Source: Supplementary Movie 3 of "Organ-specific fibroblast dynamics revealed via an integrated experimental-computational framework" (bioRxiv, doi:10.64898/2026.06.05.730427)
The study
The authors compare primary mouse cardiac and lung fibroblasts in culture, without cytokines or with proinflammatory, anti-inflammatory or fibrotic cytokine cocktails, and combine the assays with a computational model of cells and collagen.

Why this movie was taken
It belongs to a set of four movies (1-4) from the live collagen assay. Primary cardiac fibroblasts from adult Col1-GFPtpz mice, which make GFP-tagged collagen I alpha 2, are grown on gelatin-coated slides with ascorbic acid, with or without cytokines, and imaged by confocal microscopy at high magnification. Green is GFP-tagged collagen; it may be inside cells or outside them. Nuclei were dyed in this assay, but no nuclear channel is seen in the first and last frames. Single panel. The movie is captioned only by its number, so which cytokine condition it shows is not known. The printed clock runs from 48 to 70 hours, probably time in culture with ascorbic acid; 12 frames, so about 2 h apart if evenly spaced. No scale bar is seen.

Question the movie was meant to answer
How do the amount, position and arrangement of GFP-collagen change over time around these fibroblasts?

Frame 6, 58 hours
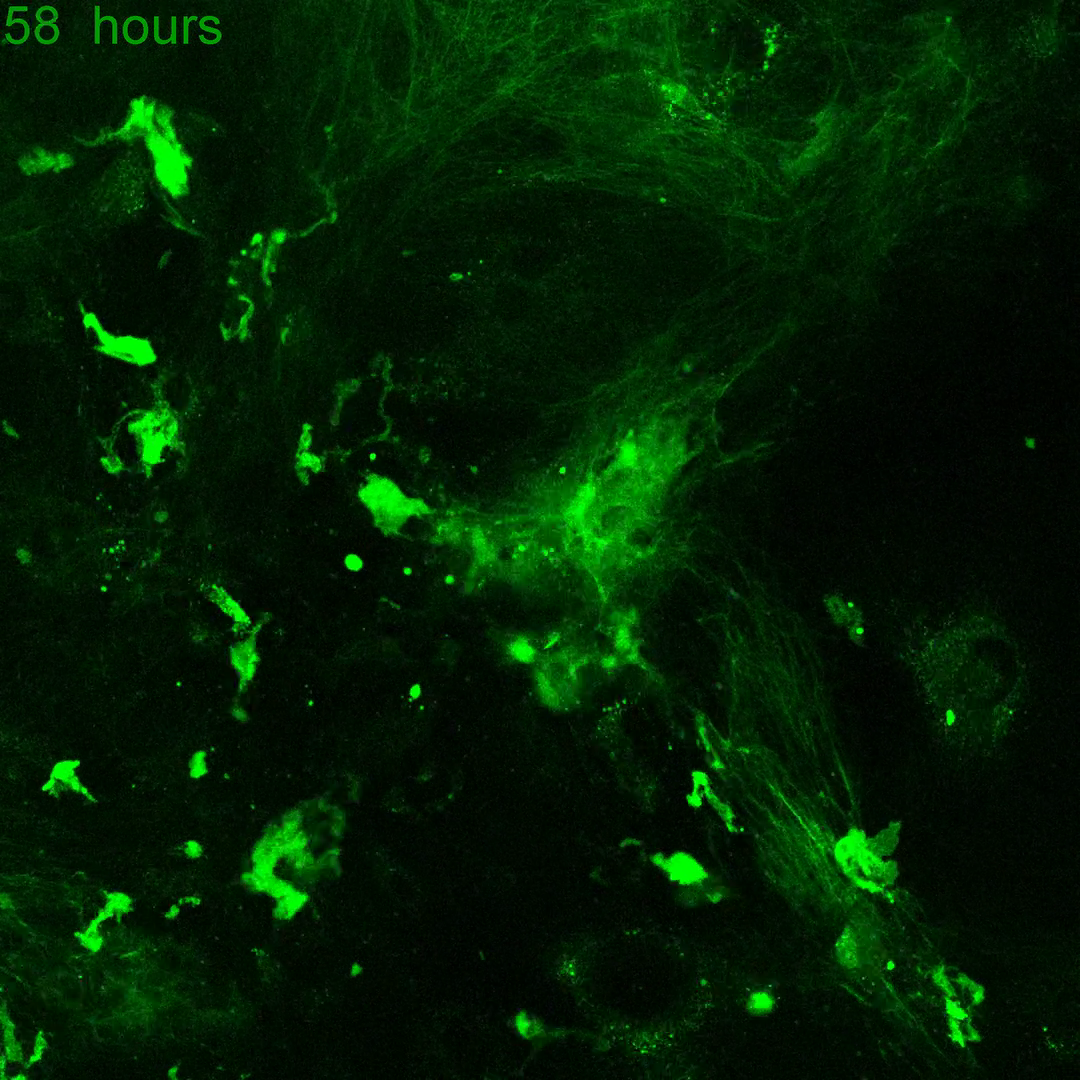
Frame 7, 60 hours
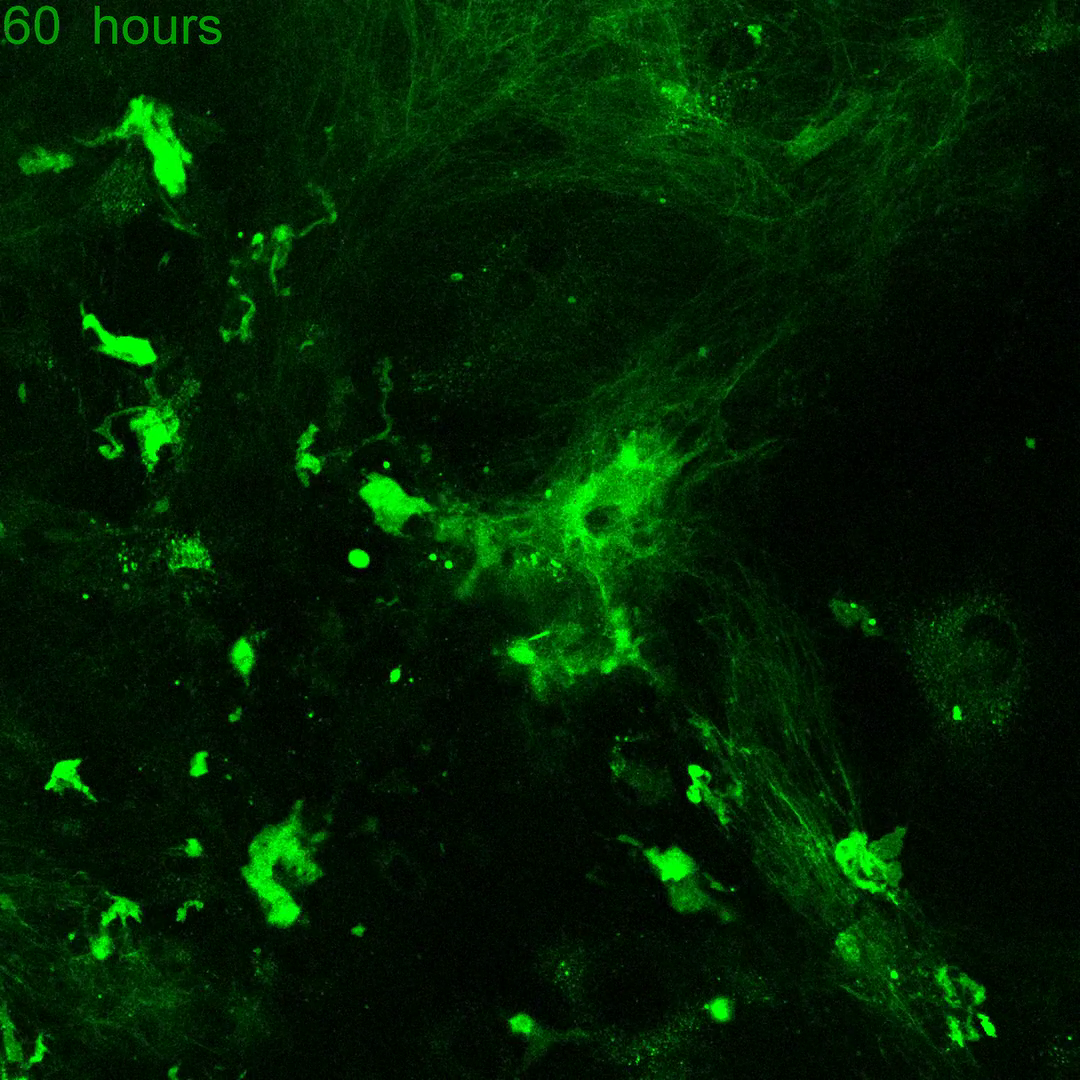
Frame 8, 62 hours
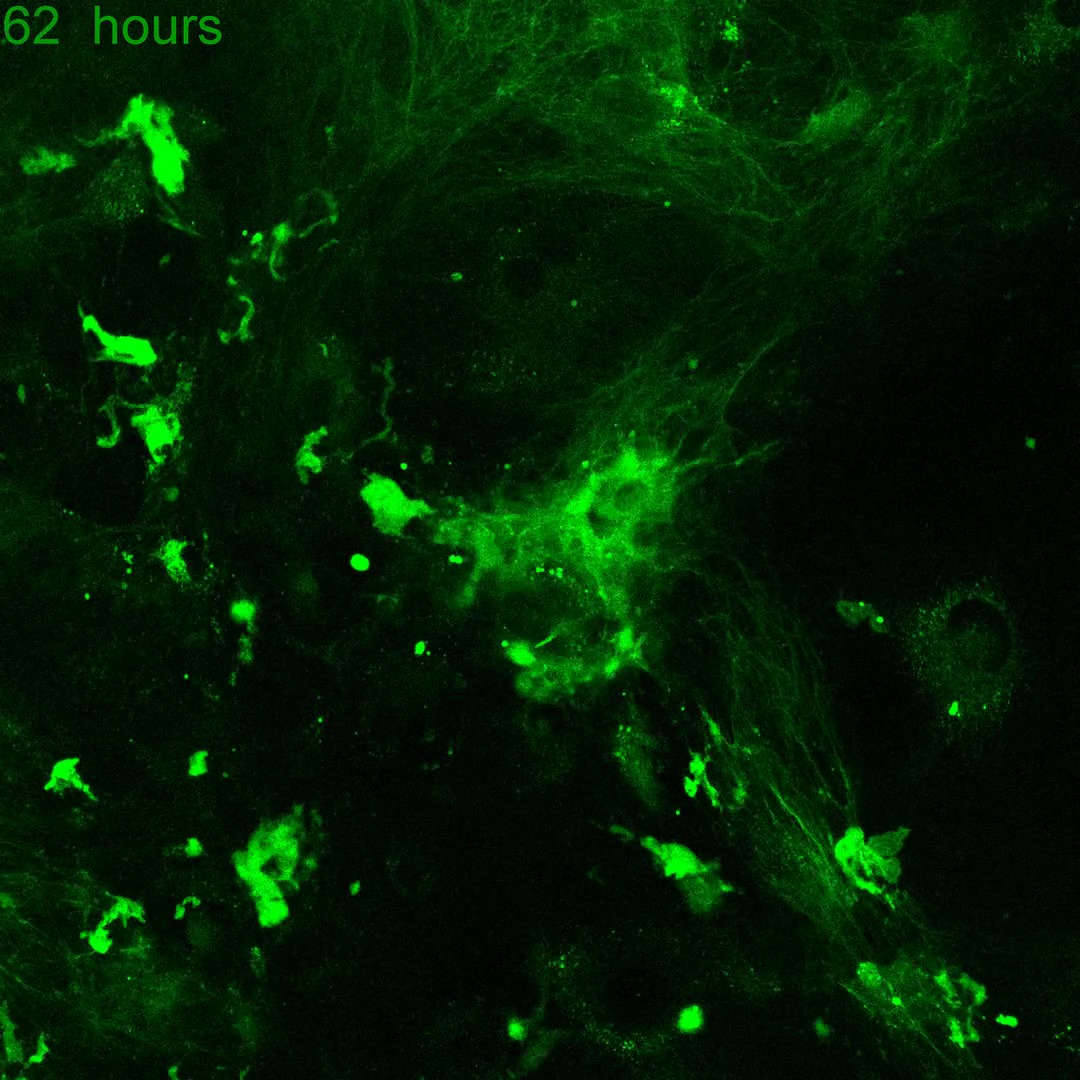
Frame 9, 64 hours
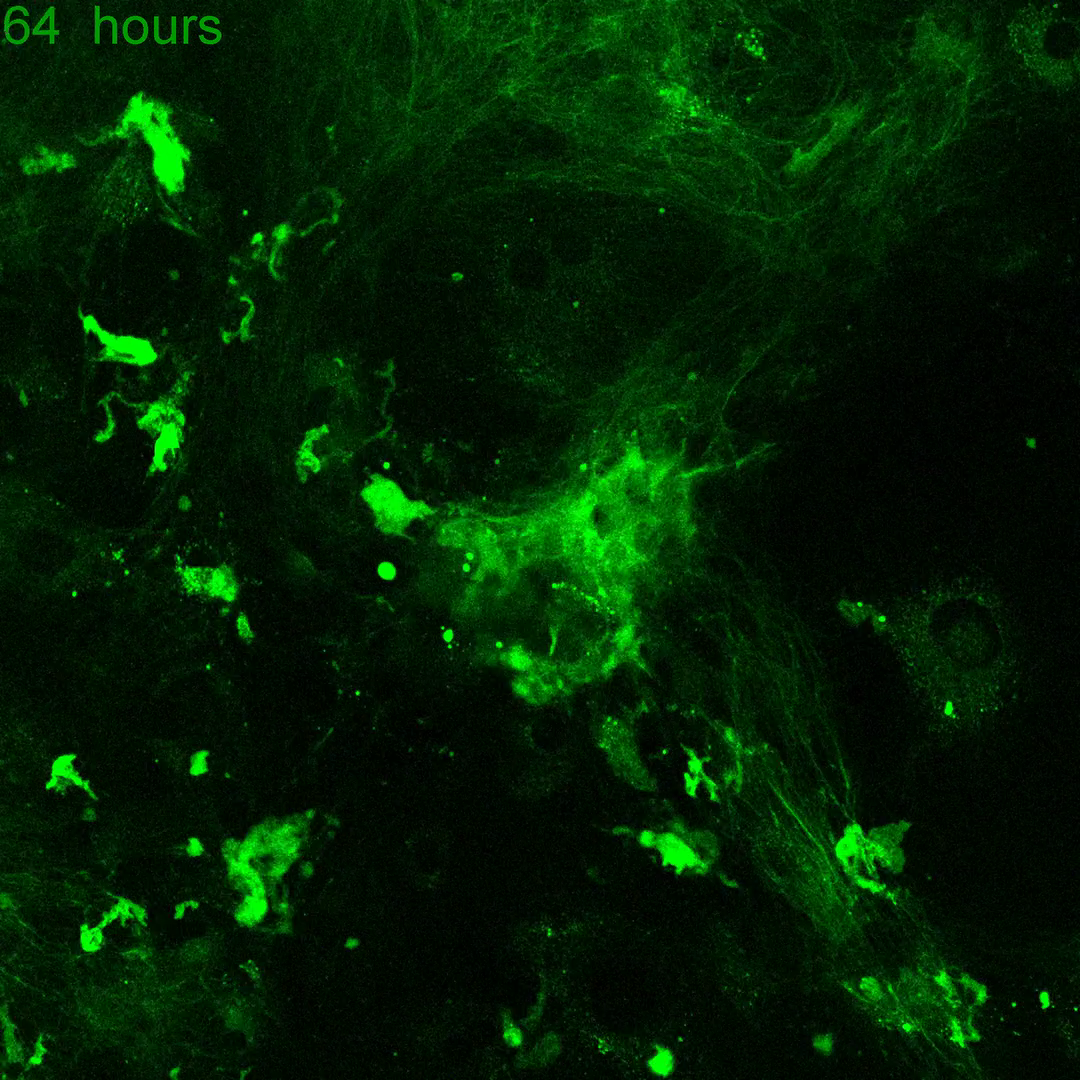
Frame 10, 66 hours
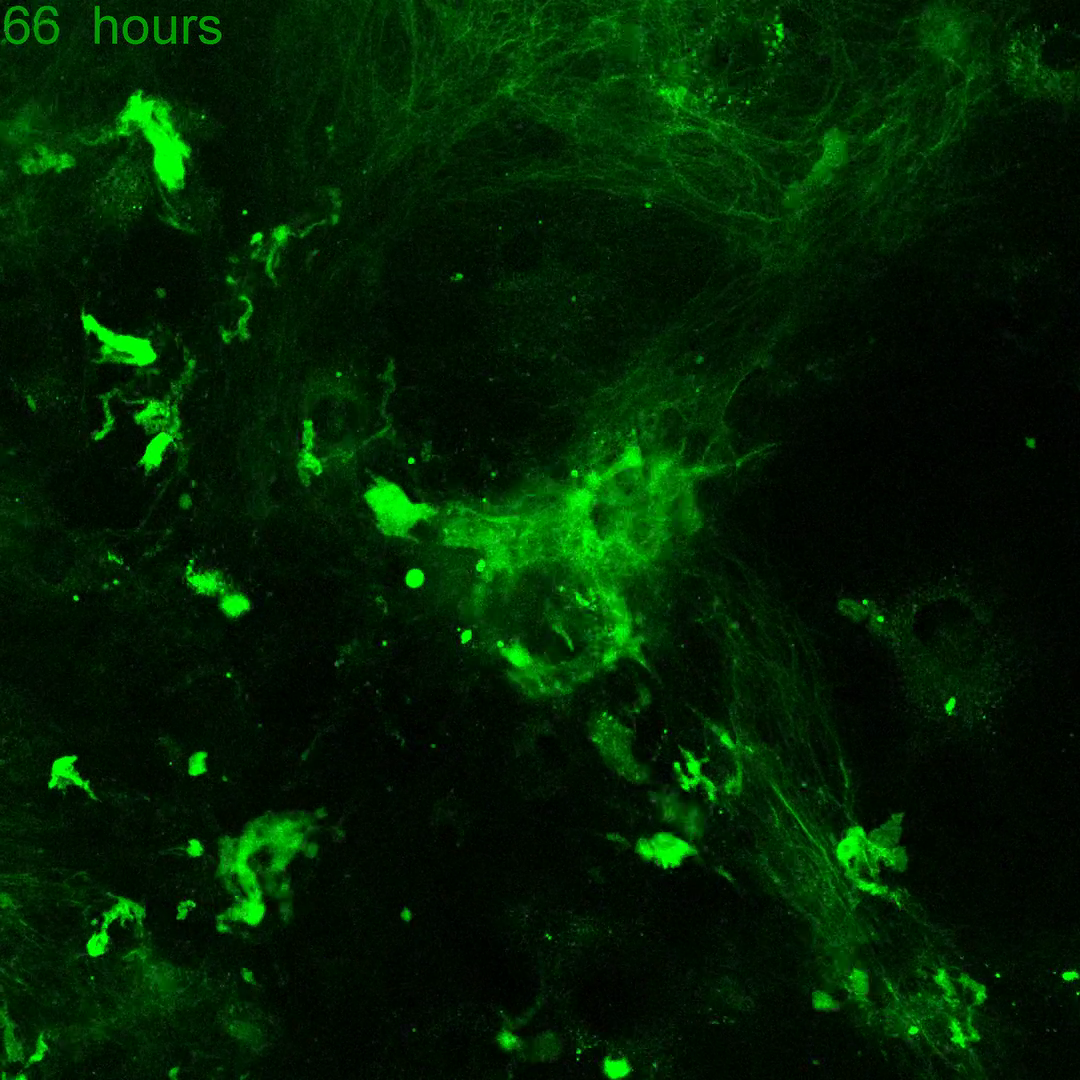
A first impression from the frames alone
A granular cap repeatedly borders a dark oval beside a dense collagen body. Grains border a dark oval at 62-64 hours and again, more clearly, at 68-70 hours, when cap and dense base shift together. Notes describe repeated joining and parting from 52 to 68 hours. Inference: a motile cell with collagen-containing vesicles may be holding, engulfing or releasing a dense piece. A contaminating macrophage is possible in a primary heart culture, since macrophages and fibroblasts can both take up collagen, but cell type is not shown. Repeated separation suggests failed or partial engulfment rather than quick uptake.

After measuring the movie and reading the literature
Granular collagen cell beside a bright mobile body
In one pair of objects in a heart fibroblast culture, a small moving cell with grains of fluorescent collagen beside a dark, nucleus-like oval meets, leaves and meets again a brighter body, but the film shows no engulfment and cannot say what the bright body is.

The deciding labels are missing: this movie has no DNA, membrane or leukocyte channel, so uptake and cell type are untested. What remains is one pair of objects in one movie.

A grainy GFP-collagen cap and a smoother, brighter body lie close at 52-54 h, merge at 56 h, touch at 58 h, stand 115 and 88 px apart at 60 and 62 h, and are together again at 64-70 h. The cap is grainier in 6 of 6 separable frames. Drift is about 2 px.

The dark oval is convincing only at 70 h, rimmed on 23 of 24 directions; 0.12% of dark points near other bright bodies do as well. At 68 h (19 of 24) it is borderline, since 5% reach 18, and at 62-64 h the arcs are within chance, 14-20% reaching 12. The claimed joint shift at 68-70 h was not confirmed: the dense part moved up about 21 px, but the cap's template match pointed elsewhere.

I read the cap and oval as an ordinary small cell: a nucleus with collagen in perinuclear compartments. Figure 5d shows grainy GFP beside stained nuclei in several conditions, and one further crescent-and-oval cell appears at the right edge here and one in Movie 4. These cells make the tagged collagen, so uptake is not needed.

The dense body stays undecided. It is branched at 54-60 h and rounder at 62 and 70 h, and its main mass shifts 44 px while the cap is far away, as a second cell might. Against this, no nucleus-like hole appears in 5 of 5 frames, and a fragment stays behind at 62 h, so break-up may explain part of the shift. An aggregate or cell remnant is almost as likely. At 70 h it lies outside the cap, no cup is resolved, and the pair's total signal shows no trend. Failed engulfment is possible, not supported over contact or passing encounters at 2 h sampling.

Of three other movies, two contain part of this: one clump in Movie 1 carried over 160 px beside a dark oval, and one moving ball in Movie 4. None showed the full sequence. Other clumps here also move, so mobility alone is not special.

The paper uses the movies for fibre deposition and shows no leukocyte marker. Intracellular collagen pools, recycling and collagen-making GFPtpz macrophages are published. I did not find this sequence in a limited search; only that single sequence is new, and its cause is unknown.

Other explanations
1) Loose dense collagen aggregate or cell remnant, moved by cells, about 40%. For: no nucleus-like hole in 5 of 5 frames; one Movie 1 clump is carried over 160 px beside a dark oval; fragment left behind at 62 h. Against: branched shape; needs an unseen carrier at 60-62 h.
2) Failed or partial engulfment or efferocytosis, about 12% (may overlap with 1). For: C-shape at 68 h. Against: at 70 h the dense body lies outside the cap, with the oval between them; no cup or phagosome resolved. Summed signal of the pair shows no trend (274,000-368,000 units, 347,000 at 70 h), though saturation makes this weak.
3) Dark oval is a vacuole or phagosome, about 8%: needs a membrane or DNA label.
4) Unrelated bodies passing or overlapping in projection, about 25% for the early contacts, about 10% for 64-70 h. For: 2 h steps; joint 68-70 h shift not confirmed by matching.
5) Macrophage, not fibroblast, about 25% for the capped cell; independent of the others. Fig. S9 shows no leukocyte marker; GFPtpz macrophages can make this collagen.
6) Division products, about 5%; image artefact, under 3%.

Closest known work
Nearest opened: PMC12595305 (keyword passages): live tagged collagen I in fibroblasts, puncta and a long-lived intracellular pool. Same: grainy intracellular collagen. Differs: no moving dense partner. PMC11735028 (keyword): fibroblasts take labelled collagen into puncta and recycle it; uptake proved there, not here. PMC6992796 (keyword): GFPtpz-collagen macrophages make and deposit collagen; so a GFP-bright macrophage need not have eaten any. PMC6759523 (keyword): same GFP-topaz collagen in bone cells, which push and reshape the matrix; no carried clump in passages read. PMC12012225 (keyword): cells move and loop tagged fibrils; different cell and scale. PMC8306806 (keyword): review, cardiac myofibroblasts engulf dead cells. Abstract only: PMC4635314, PMC9033714 (Endo180-family collagen uptake), PMC3430864 (macrophage partial engulfment and expulsion of yeast). Left as new: only the sequence of contact, parting and contact for one pair, unexplained.

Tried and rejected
Drift and repeated frames: not the cause. Whole-frame null for the oval replaced by the stricter near-bright null, which removed support at 62-64 h and made 68 h borderline. Joint shift by template matching: failed for the cap. Pair signal for uptake: no trend, limited by saturation. Nucleus-like hole in dense body: none in 5 of 5. Mobility compared with other clumps: not a clean contrast. Several neighbours are static (median step 1-3 px), but others have median steps of 10-18 px and maxima near 43 px, partly linking or merging errors; my earlier statement that other clumps move only 1-6 px was wrong. Physical distances not given, no scale.

